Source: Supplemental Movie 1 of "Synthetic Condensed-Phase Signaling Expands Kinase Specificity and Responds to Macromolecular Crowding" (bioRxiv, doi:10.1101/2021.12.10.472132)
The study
The authors build synthetic protein condensates (SUMO10-SIM6, no fluorescent tag) in budding yeast, recruit kinases and substrates into them with SIM tags, and study phosphorylation there.

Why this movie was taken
It follows a live reporter through mitosis and mitotic exit. According to the text, the cells carry the condensate scaffold, the substrate ELK1-SIM and the cell-cycle kinase Cdk1 tagged with SIM; the movie legend does not restate the strain. Red is mCherry-ELK1, which is recruited to the condensates. Green is NLS-GFP-2xWW, whose WW domains bind phosphorylated serine-proline motifs and which also carries a nuclear localization signal; overlap looks yellow. No nuclear marker or cell outline is shown. The four panels are four separate fields of view containing cells exiting mitosis. Each frame is an average projection of a 4.8 µm z-stack (0.4 µm steps), taken every 10 min; the printed clock runs from 0 to 80 min. No scale bar.

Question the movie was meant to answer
Where is the green reporter relative to the red ELK1 signal, and does its distribution change over time?

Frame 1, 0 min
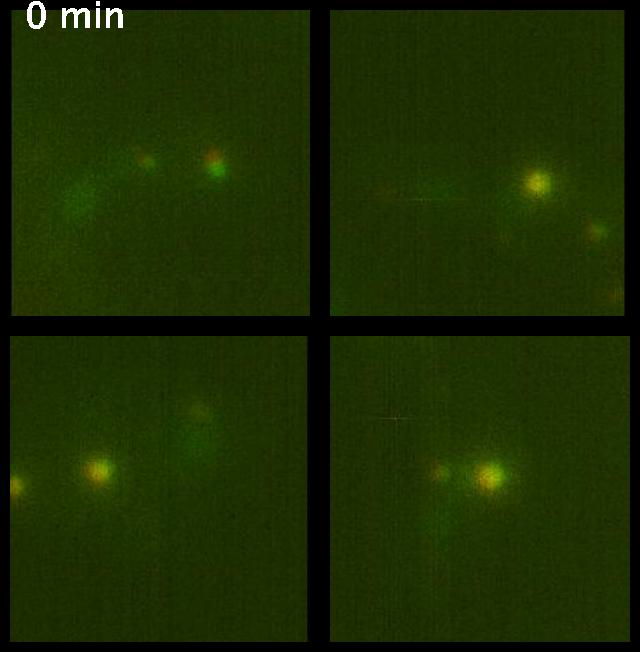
These yeast build a synthetic compartment in which kinase and substrate meet. The SUMO10-SIM6 scaffold condenses through many weak SUMO-SIM contacts, and spare SUMO sites capture SIM-tagged clients, here ELK1 and Cdk1. Cdk1 phosphorylates serines and threonines followed by proline, and the reporter's WW domains bind phosphorylated serine-proline sites. The reporter's NLS pulls the other way, so its position should reflect competition between phospho-ELK1 in condensates and nuclear import. Yeast nuclei stay closed through mitosis, so import can continue throughout. Cyclin-bound Cdk1 normally peaks in mitosis; at exit, cyclins are destroyed and phosphatases such as Cdc14 reverse its work. The experiment asks whether the reporter follows that fall.

At the start, the reporter is largely concentrated with ELK1: three fields each contain a bright focus where the two overlap, as expected if condensed ELK1 is phosphorylated. In the fourth, the reporter focus sits beside ELK1 and only partly overlaps it, perhaps because the condensate moved between exposures or the reporter occupies a neighbouring structure. Fainter, broader reporter patches lacking matching ELK1 are probably nuclei, though no marker confirms this. Cell-cycle stage is likewise not visible here, so high mitotic Cdk1 activity is inferred from the study design.

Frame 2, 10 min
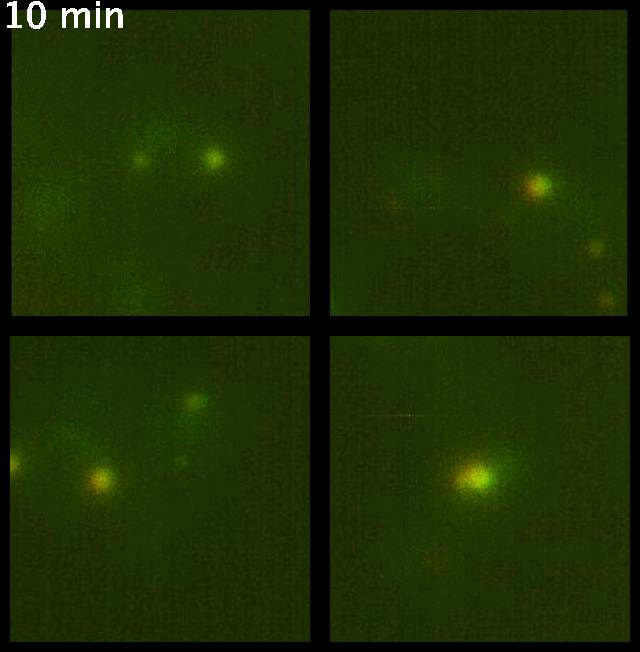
Most of the concentrated reporter is still held at ELK1, so condensed ELK1 probably still carries enough phosphorylated serine-proline sites to outcompete nuclear import. A bright shared focus persists in every field, and the faint, broad reporter patches show no clear gain at its expense. Those patches have shifted, as nuclei can in living cells, but their identity remains unproven.

In the field where reporter and ELK1 sat side by side, the two now coincide. This favours condensate movement between exposures over reporter in a separate structure, and a slight offset has now appeared in another field.

Where a large and a small condensate were neighbours, one larger, elongated, brighter body remains. They may have met and be coalescing, as liquid-like condensates can, but overlap in the projection would look the same. A new faint ELK1 spot nearby could also be the small one, displaced.

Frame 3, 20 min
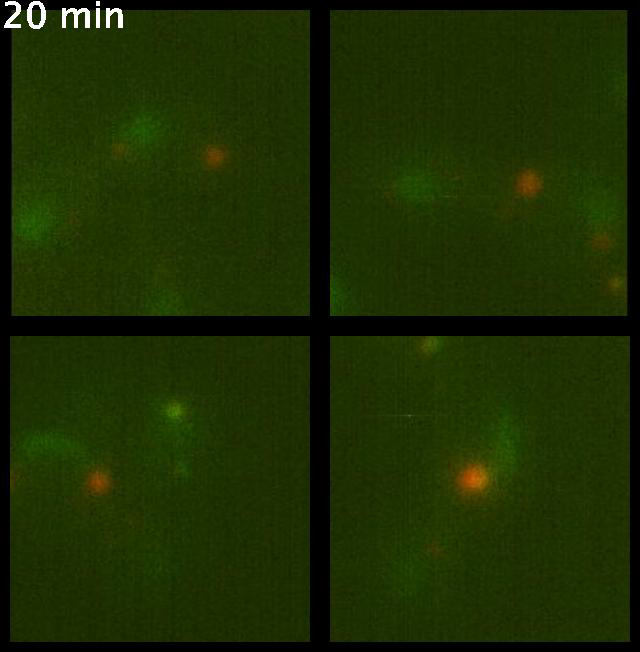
The condensates have let go of the reporter while keeping their substrate. In all four fields the main condensate still holds ELK1 but has lost most or all of its reporter, with a trace left in the largest. The broad patches brightened over the same interval, as expected if freed reporter is imported into nuclei. Two patches are now arc-shaped or elongated, perhaps nuclei stretched by division or squeezed by neighbouring structures.

Since ELK1 stayed, the scaffold did not dissolve; probably its phosphorylated sites were erased as Cdk1 activity fell and phosphatases took over. Weak WW binding would let the reporter follow within minutes. Faster nuclear import could also contribute, and Cdk1 itself is unseen.

A few other condensates still hold reporter, one more brightly than before, which argues against bleaching and suggests cells at different stages. The shared timing across fields may simply reflect how cells were chosen.

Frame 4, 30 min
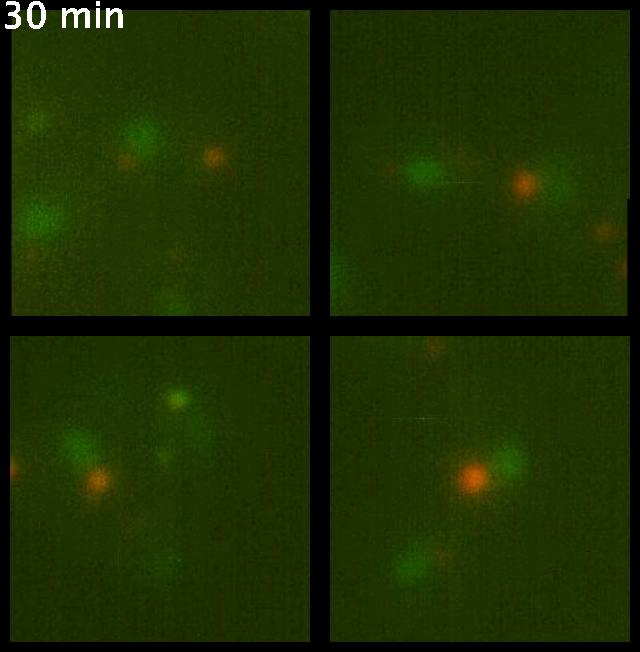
The released reporter is gathering into compact bodies that look increasingly like nuclei, while ELK1 stays condensed. The two stretched patches have rounded up, one beside its condensate and one almost touching the largest. Yeast nuclei elongate in anaphase and round up afterwards, so this fits mitotic exit, although tilting or a neighbouring structure letting go could look similar. Several patches are brighter or better defined, consistent with continued import, though a more compact nucleus would also concentrate the same reporter.

The condensates are at their emptiest stage rather than completely empty. The largest keeps a fainter trace of reporter than before, close to the level at small ELK1 spots that look reporter-free. Two other main condensates hold, if anything, slightly more than at 20 min, though one now lies against a nucleus-like patch. Two smaller condensates that still held reporter at 20 min now show mainly ELK1, so they seem to have followed the same course later, as expected if each cell's Cdk1 activity falls on its own schedule. One focus still holds reporter strongly, so release is not a uniform effect of imaging; its cell is probably at another stage.

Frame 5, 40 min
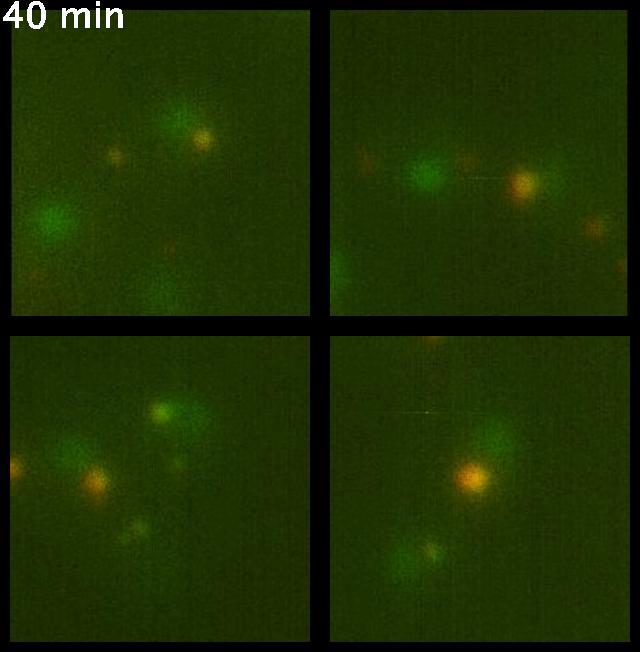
The condensates are recapturing the reporter, so the release was temporary. The main condensate in every field, largely reporter-free at 30 min, again shows reporter overlapping ELK1, at roughly 60 to 70% of its 10 min brightness, and several smaller ones have begun to follow. The nucleus-like patches near the lower-left and lower-right condensates have dimmed, as expected if WW binding is again outcompeting nuclear retention.

Probably ELK1 is being phosphorylated again. After mitotic exit, budding yeast rebuild Cdk1 activity with G1 cyclins, then S-phase cyclins, and the low-activity window can be brief. Kinase held beside its substrate in the condensate might respond early in that rise. But Cdk1 and cell stage are unseen, and another proline-directed kinase or falling phosphatase activity could contribute.

Recovery is uneven: some ELK1 spots remain nearly reporter-free. The patch between two such spots in the upper-right field has brightened further, as has an isolated patch in the upper-left, so nuclear reporter is still accumulating where condensates have not switched, and a general gain in signal is unlikely. Reporter sits slightly to the same side of ELK1 in three fields, in large and small condensates alike, as in earlier frames; this is a channel offset rather than uneven binding.

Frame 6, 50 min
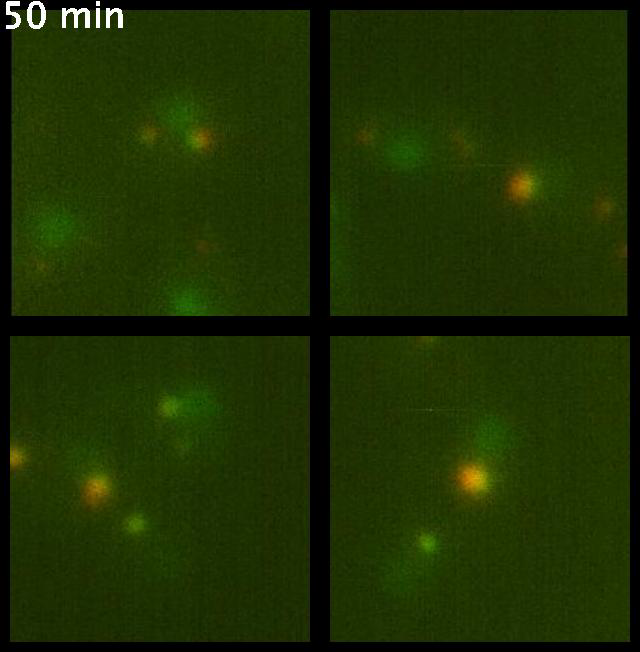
Recapture is spreading through the smaller condensates, each apparently drawing on a nearby reporter pool. The clearest case lies below the largest condensate: a small body that held a faint trace at 40 min is now a bright, compact reporter focus, while the nucleus-like patch beside it has faded. Another small focus, in the lower-left field, has also sharpened and brightened. The main condensates keep their reporter, and some adjoining patches have dimmed further. Renewed ELK1 phosphorylation, probably by rising Cdk1 activity, would explain this shift.

The focus that kept its reporter at 30 min is a little weaker, but its ELK1 has fallen by a similar fraction. The condensate has therefore probably shrunk or moved in depth; there is no sign yet that its ELK1 has let go of the reporter.

Reporter still sits to the same side of nearly every condensate in three fields, in keeping with channel offset. In the upper-left field it leans instead toward the adjoining nucleus-like patch, probably because nuclear reporter overlaps the condensate in projection.

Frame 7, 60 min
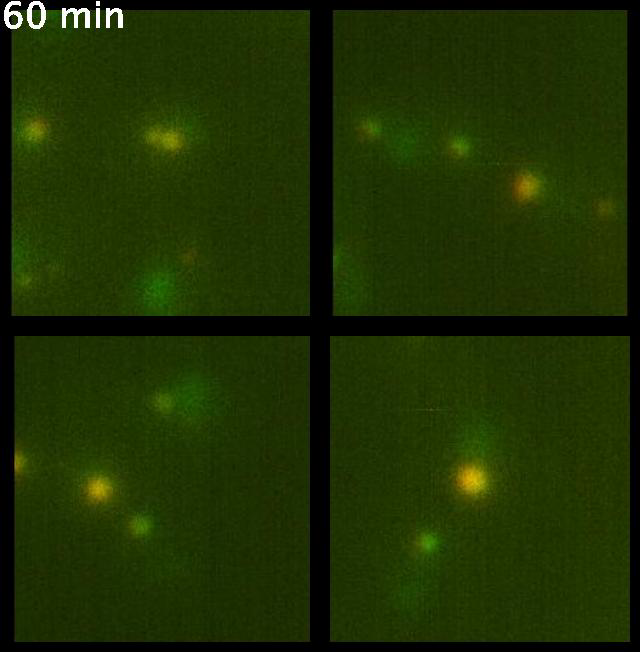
Recapture has now reached condensates that lagged behind and has deepened in those that led. In the upper-right field, two small ELK1 bodies flanking a nucleus-like patch were nearly reporter-free at 50 min; both now hold clear reporter, while the patch has dimmed. Reporter in the lower-left main condensate has risen by more than half and in the largest by about a third, which is why ELK1 there looks more evenly covered. In the upper-left field, both ELK1 bodies overlap strongly with reporter and the patch beside them has dimmed by about a third. Transfer from nucleus to condensate, driven by ELK1 phosphorylation as Cdk1 activity probably rises, fits these cases.

Those two upper-left condensates have drawn together but remain distinct, so contact or overlap is possible but not fusion. A third shared focus at the edge probably drifted into view.

Not every cell has switched: one bright patch at the bottom of that field still sits beside ELK1 that holds little reporter. In the lower-left field, the focus that kept its reporter at 30 min has weakened further in ELK1 and reporter together, so release is still not shown, although the patch beside it is now slightly brighter.

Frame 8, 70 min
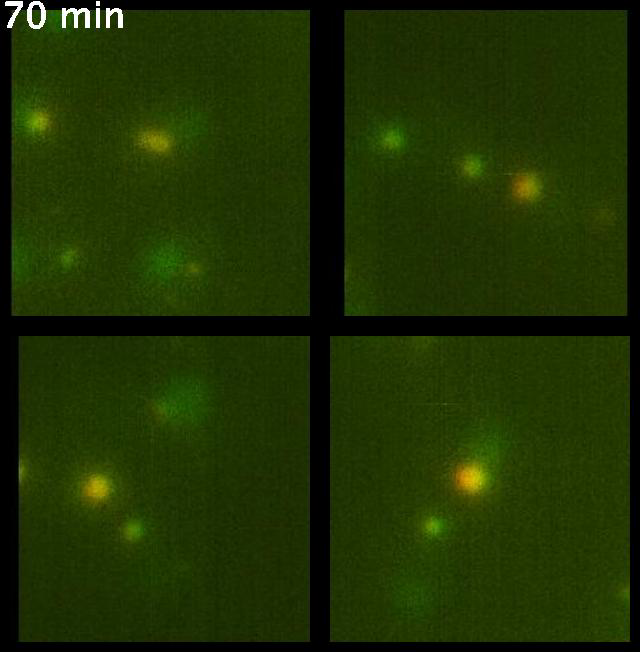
Recapture is holding in the main condensates and may be reaching the last laggard. In the upper-left field, the ELK1 spot that had little reporter now holds clearly more of it relative to ELK1, while its neighbouring patch is almost as bright as before. This would fit the beginning of recapture, although nuclear signal close by could add to the spot. In the upper-right field, the outer small condensate has brightened with reporter and the separate patch beside it has vanished, suggesting transfer, although a nucleus overlapping the condensate could look similar.

In the lower-left field, the weakening focus has lost about half its reporter, but also about half its ELK1 since 50 min, so the reporter carried per ELK1 has dropped only modestly. This differs from 20 min, when reporter left and ELK1 stayed. The condensate may be shrinking, dissolving or moving in depth, perhaps with some release; the bright nucleus-like patch beside it has brightened little since 60 min.

The upper-left pair now appears as one elongated body. Its total ELK1 signal roughly equals that of the two separate bodies at 50 min, as coalescence or close overlap would give.

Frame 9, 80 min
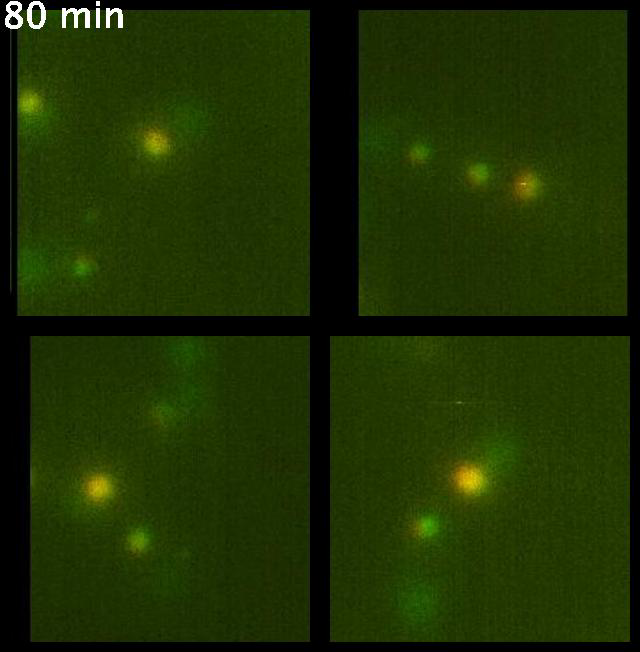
Recapture is now a sustained state: the main condensate in every field has held reporter alongside ELK1 since 40 min, longer than the release lasted. This fits renewed proline-directed phosphorylation, probably by rising Cdk1, rather than a brief pulse.

The upper-left pair is now one rounded body with at least the combined ELK1 of its two former parts. That is the shape and amount expected after liquid-like coalescence, though exact overlap in projection could look the same.

The cell with the weakening focus in the lower-left field is still changing. Its compact nucleus-like patch has become fainter and drawn out, with a second patch near the field edge. The nucleus may be stretching or dividing, which would place this cell later in mitosis than its neighbours, but a neighbouring nucleus could have drifted in. Some reporter still lies near its weak ELK1 spot, too mixed with the patch to tell retention from release.

In the upper-right field, the outer condensate has dimmed and a faint patch lies beside it again, so the apparent transfer at 70 min was probably partly nuclear overlap, although partial release is possible. The lagging upper-left cell has lost both ELK1 and reporter signals, so it probably left the imaged volume, and its recapture remains unconfirmed.

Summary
SUMO10-SIM6 condensates hold ELK1 and, according to the text, Cdk1. Phosphorylated serine-proline sites on ELK1 bind the reporter's WW domains, while its NLS draws it into the nucleus. Reporter position therefore reads the balance between kinase and phosphatase, not Cdk1 alone.

At 0 and 10 min, most concentrated reporter lay with ELK1, though at 0 min one field showed the two side by side. By 20 min the main condensates had lost roughly 70 to 85% of it and broad, nucleus-like patches had brightened, while ELK1 stayed condensed. This fits falling Cdk1 activity and active phosphatases at mitotic exit; in budding yeast Cdc14 and PP2A share that work (PMC6857435). By 30 min stretched patches had rounded up, as nuclei do after anaphase.

At 40 min the main condensates held reporter again, partially at first, and kept it through 80 min; smaller condensates followed, mostly by 60 min. Cdk1 rising again with G1 and S-phase cyclins is the probable cause. Cells were not all in step: one lower-left focus kept its reporter while the main condensates were empty. It weakened from 50 to 70 min, but its ELK1 fell alongside, so that was not a clear release.

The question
The reporter begins largely with ELK1 (0 and 10 min), leaves it for separate broad patches (20 and 30 min), then returns (40 to 80 min). The movie answers this clearly for the main condensate in each of the four fields; 0, 20 and 60 min show it best. Persistent ELK1 shows that release was not condensate loss, and recovery argues against bleaching.

The mechanism is answered only partly. Nuclei, cell outlines, cell stage and Cdk1 activity are not shown, and there is no phosphosite-mutant or kinase-inhibition control here. A steady offset between channels in three fields explains why reporter sits to one side of ELK1 there. Averaged projections make some overlaps with nuclei uncertain, and few cells are followed.

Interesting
1. Several smaller condensates regain strong reporter 10 to 20 min after the main ones (lower-right, upper-right). They might be in daughters, which in budding yeast usually have a longer G1; in glucose, daughters lagged mothers of the same size by about 8 min (PMC2756959). Low confidence: cell boundaries are unseen. Test with a bud-neck marker, Whi5 and outlines.

2. Late small condensates carry about twice as much reporter relative to ELK1 as the large ones (lower-right, lower-left and upper-right, 60 and 80 min). At the start, small and large bodies in the lower-right and upper-right fields were similar, so size alone is not the reason. The main condensates also end with less reporter per ELK1 than at 10 min. Small bodies might be more fully phosphorylated, or limited reporter might not saturate large condensates, three of which gained ELK1. Moderate confidence in the difference, low in its cause, because nuclear overlap could contribute. Test with calibrated, aligned 3D ratios, varied reporter levels and non-phosphorylatable ELK1.

3. The upper-left pair approaches at 60 min, looks elongated at 70 and is one rounded body at 80, suggesting liquid-like coalescence. The final body has at least the combined ELK1 signal of the two, which argues against one having left the volume. Moderate confidence: bodies in different cells could still overlap. Test with fast 3D imaging, a membrane marker and photobleaching recovery.

